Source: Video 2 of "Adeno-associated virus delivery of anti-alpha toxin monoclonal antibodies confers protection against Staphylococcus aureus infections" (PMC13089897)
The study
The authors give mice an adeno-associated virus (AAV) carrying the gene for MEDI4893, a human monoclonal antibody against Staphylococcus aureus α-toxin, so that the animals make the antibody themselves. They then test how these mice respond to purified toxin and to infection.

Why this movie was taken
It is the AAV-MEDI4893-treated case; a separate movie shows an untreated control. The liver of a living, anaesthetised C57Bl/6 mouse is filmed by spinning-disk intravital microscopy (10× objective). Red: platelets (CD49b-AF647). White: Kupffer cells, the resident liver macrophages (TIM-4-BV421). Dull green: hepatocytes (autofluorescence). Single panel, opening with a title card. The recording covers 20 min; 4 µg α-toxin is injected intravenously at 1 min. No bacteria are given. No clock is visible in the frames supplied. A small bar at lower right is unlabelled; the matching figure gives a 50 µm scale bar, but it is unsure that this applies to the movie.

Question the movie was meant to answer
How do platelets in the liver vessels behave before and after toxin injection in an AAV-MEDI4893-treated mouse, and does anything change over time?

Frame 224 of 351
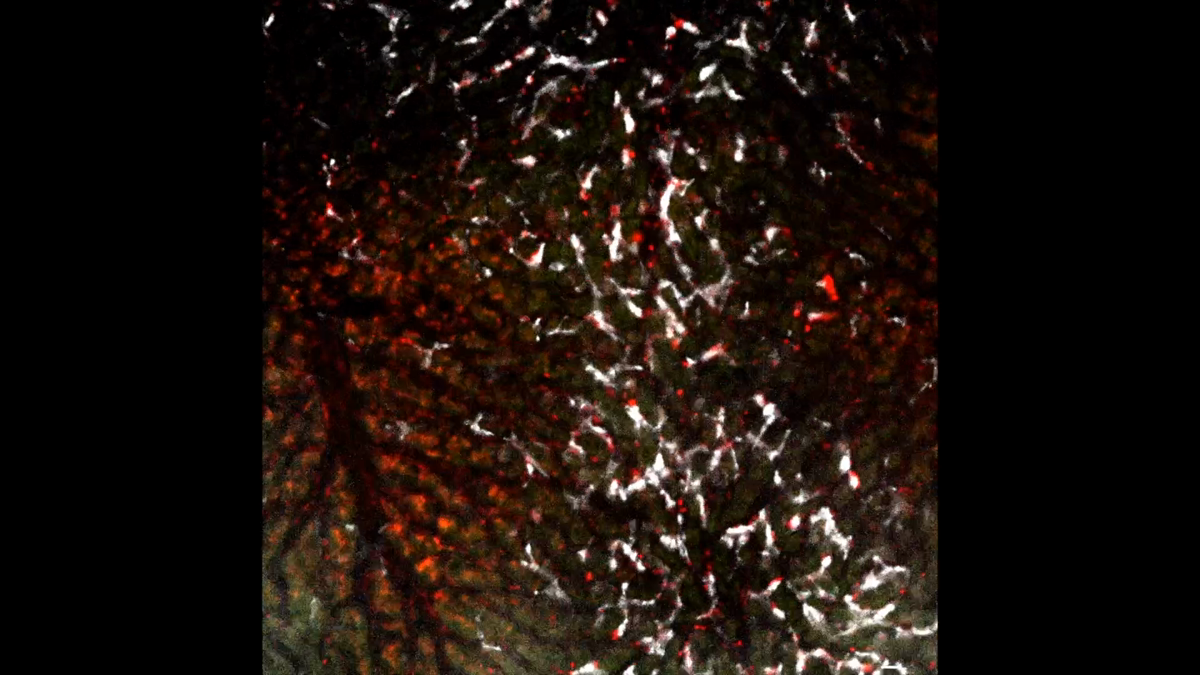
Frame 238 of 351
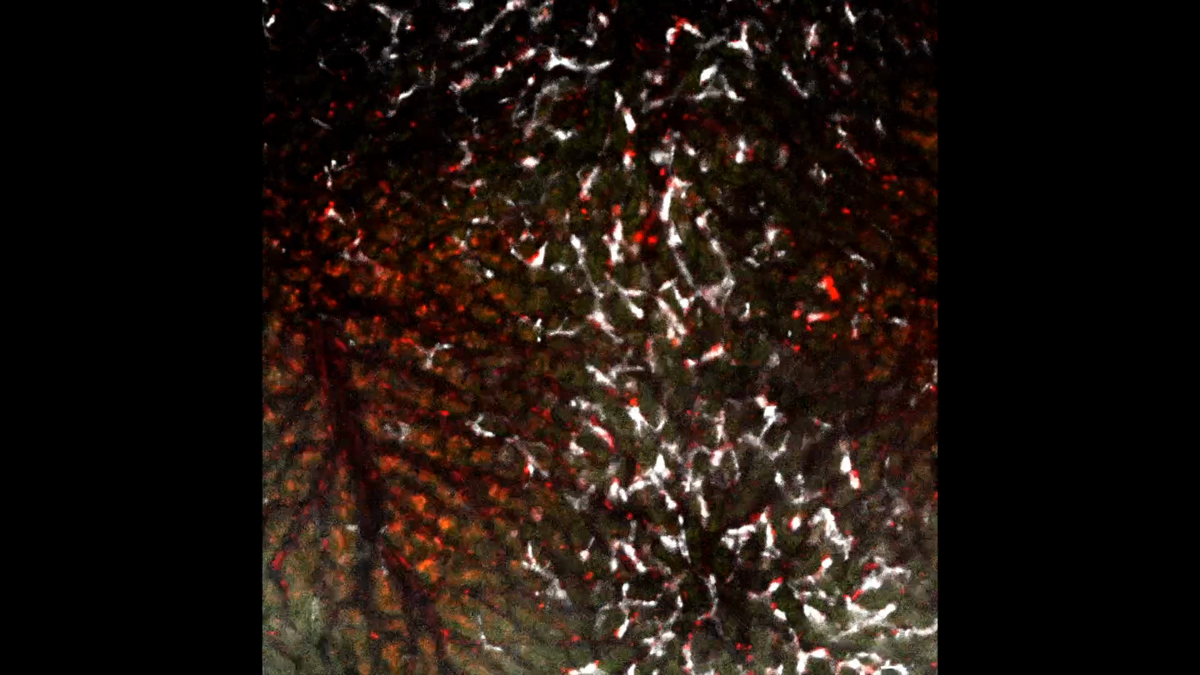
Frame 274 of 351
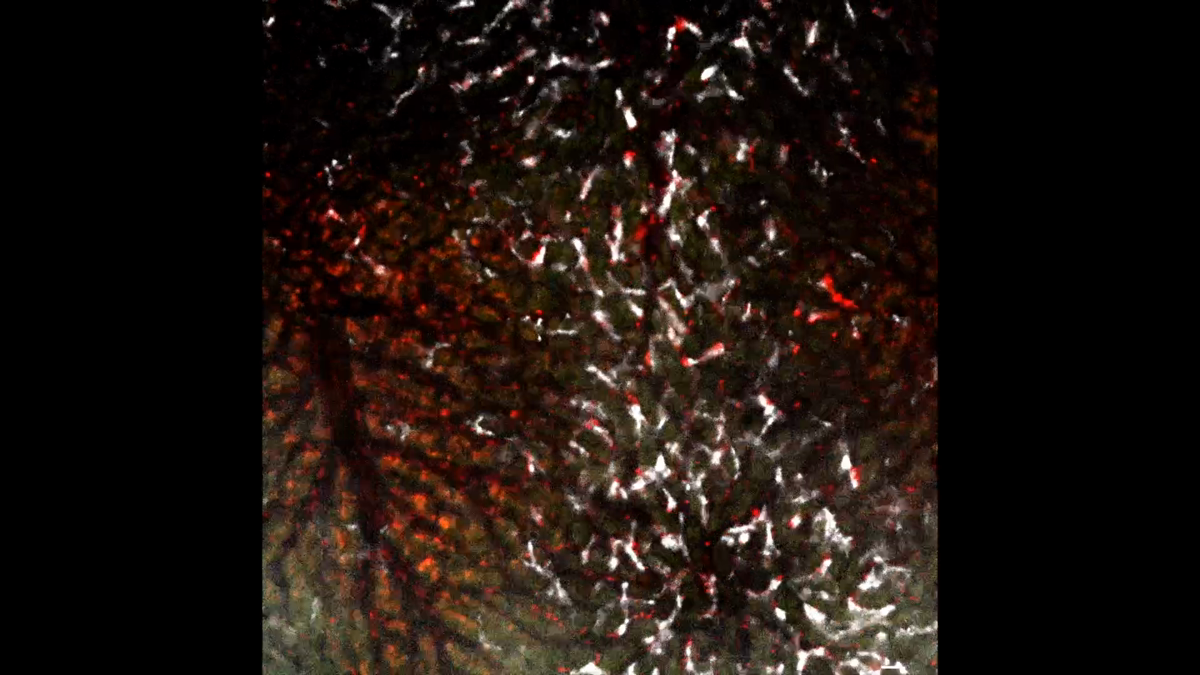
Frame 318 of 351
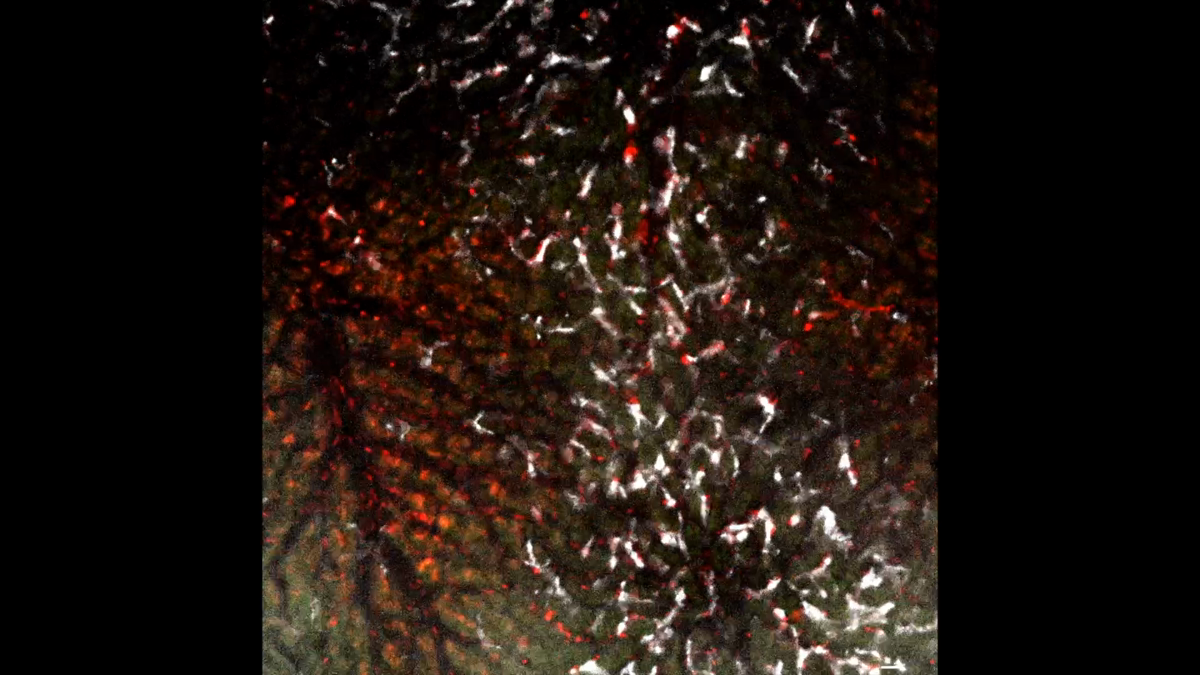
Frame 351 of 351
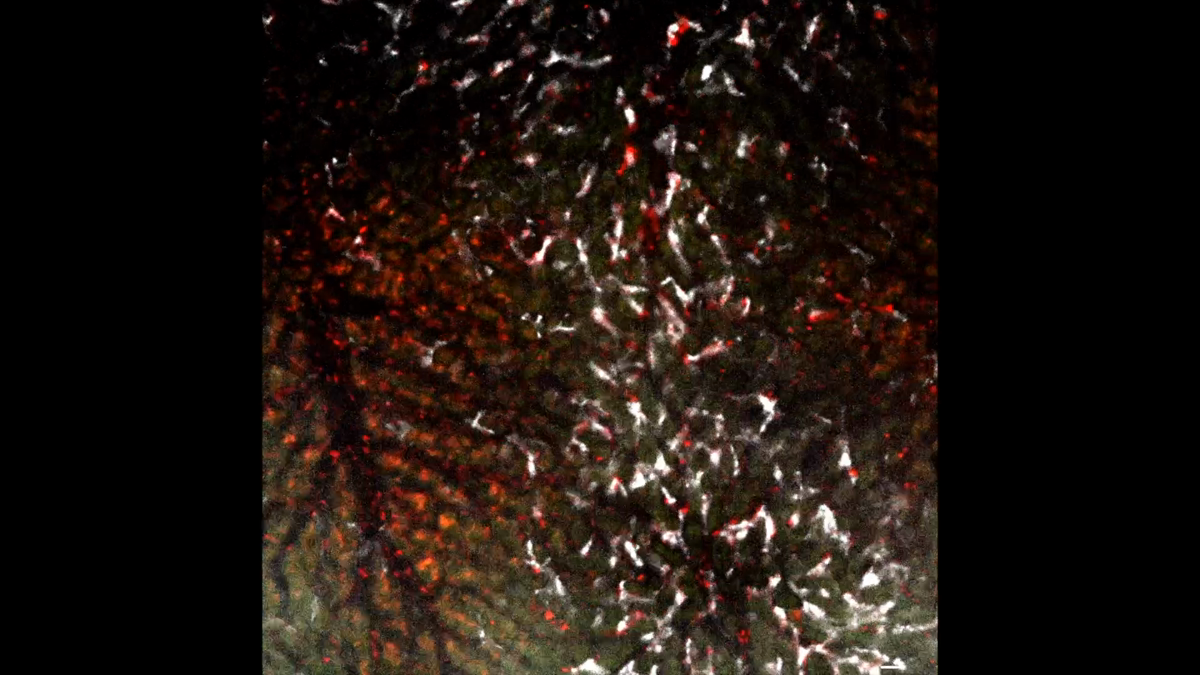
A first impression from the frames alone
A long-lived CD49b patch on a Kupffer cell is drawn into a strand and breaks into pieces. Frames: the patch is compact and nearly unchanged from the first tissue image to about 251. It has a tail at 274, is a thin curved strand along the sinusoid at 291-318, and is a row of separate spots by 331-351. The notes record about a twofold lengthening without gain in total signal. Inference: a loosely bound platelet mass present before toxin is being pulled apart by flow instead of consolidating. Firm platelet-platelet or fibrin bonds would be expected to resist this. The patch was stable for many minutes before it yielded, so something changed locally: flow, grip on the macrophage, or platelet bonding. A crawling CD49b-bearing NK cell could explain the early stretch but not the scattering.

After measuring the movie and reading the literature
Platelet clump stretches, breaks up and partly resettles
In one antibody-protected mouse, 1 of 30 patches of platelet-marker signal present at the start sat beside a liver macrophage for about 13 minutes, then stretched along a vessel-like path, broke up and lost nearly half its signal, while one piece slowed to a near stop a few pixels from another macrophage.

Vessel flow, platelet identity and fibrin could not be tested, so the cause of this event stays open. What is seen is one break-up, in 1 of 30 baseline patches in one antibody-protected mouse.

The largest patch of CD49b signal lies beside a TIM-4+ Kupffer cell before toxin is given and stays a single mass for about 13 minutes. It may have gained some material in its last minutes, but the evidence is weak: background-corrected red rises, while raw red is barely above its first value. At frames 267-274 a tail appears and the mass necks. Signal then leaves the first site and appears further along one curved track, with the total roughly held until about frame 304. The strand beads and breaks and the total falls by about 45%. The furthest piece slows, shortens and ends 4-6 pixels from another Kupffer cell; contact is not shown. Splicing, drift, bleaching or a focus step do not explain this sequence, though slow defocus may contribute to the late loss.

The best reading is a loosely held platelet aggregate coming apart. NK cells are a weaker candidate, since they are rare and fainter with this label in liver. Drag by blood and weak bonds are inferences. Some signs go against a simple downstream pull: small red spots on the same track earlier seem to move the other way, and some red spreads behind the first macrophage. Nothing links the event to toxin or antibody.

My stretch screen was not specific, flagging 6 of 30 patches here and 6 of 41 in the untreated movie; on viewing, only this one is clear. One patch in the untreated movie throws a faint wisp. That movie is usable only for about 7 minutes before aggregates flood it, too short to prove absence. The third movie is not testable.

The source paper does not report the event. It says no aggregation was detected and platelets moved freely; Figure 2C shows the patch at the start and not at the end, without comment. The opened supplementary platelet counts do not bear on it.

Unstable aggregates that expand and tear off host cells were filmed in mouse liver with this same label after LPS, and their formation needed neutrophils or Kupffer cells. This is therefore a new case of a known kind. What remains is a slow stretch beside a Kupffer cell without LPS, and a piece arrested near a second one, seen once.

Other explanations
1. CD49b+ NK cells crawling or dispersing: 8%. For: the marker labels NK cells. Against: they are rare in mouse liver and fainter than platelets (PMC3176312), while this patch is among the brightest objects and is long; ends as pieces.
2. Platelets on a VWF or fibrin strand: 10%. For: thin beaded strand, slow creep. Against: no stain; compact start.
3. Megakaryocyte fragment with proplatelet-like beads: 4%. For: shape. Against: rare in adult liver (established knowledge), no nuclear marker.
4. Focus or z-motion: 8%. For: smooth sharpness loss (15.5 to 14.2) and late loss could be out-of-plane. Against: ordered spread at roughly conserved total, macrophages stay put, no step at the break.
5. Bleaching, scaling, splice: under 5%. Reference flat, frames continuous.

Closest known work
PMC3176312 (opened passages), nearest: spinning-disk imaging of anti-CD49b platelets in mouse liver. After LPS, aggregates are 'dynamic', 'continually expanding and sloughing off', one tearing off a neutrophil (Movie S7); neutrophil or Kupffer depletion greatly reduces aggregation. Same: label, organ, unstable cell-anchored aggregate that tears off. Differs: LPS, neutrophil host in the filmed example, loss into circulation. In untreated liver, platelets almost never stayed adherent. Left as new: a several-minute stretch beside a Kupffer cell without LPS, and one piece arrested nearby.
PMC12687593 (opened passages): simulated reversible VWF-platelet aggregates; no Kupffer cell, no resettling.
PMC7750493 (opened passages): Kupffer-dependent platelet aggregates in liver at days 1 and 3 after AAV8; passages read do not follow a single aggregate.
PMC8619398 (search only): drug-driven thrombus dissolution.
Ref 17 of the source (irreversible toxin aggregation) not found or read.

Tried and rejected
Automatic screen for stretching is not specific: it finds the known case but flags 6 of 30 S2 patches and 6 of 41 S1 patches. By eye the other five in S2 are Kupffer-lying or hepatocyte-like signal that fades, shifts or merges, not clear stretch-and-scatter; so counts rest on visual reading. 'All patches dissolve this way': rejected. Splice, drift, focus step, bleaching, macrophage fading as cause of growth: not supported. 'Distal piece touches a Kupffer cell': withdrawn. Secure 15-20% growth: narrowed. Scale bar could not be fixed, so results stay in pixels.

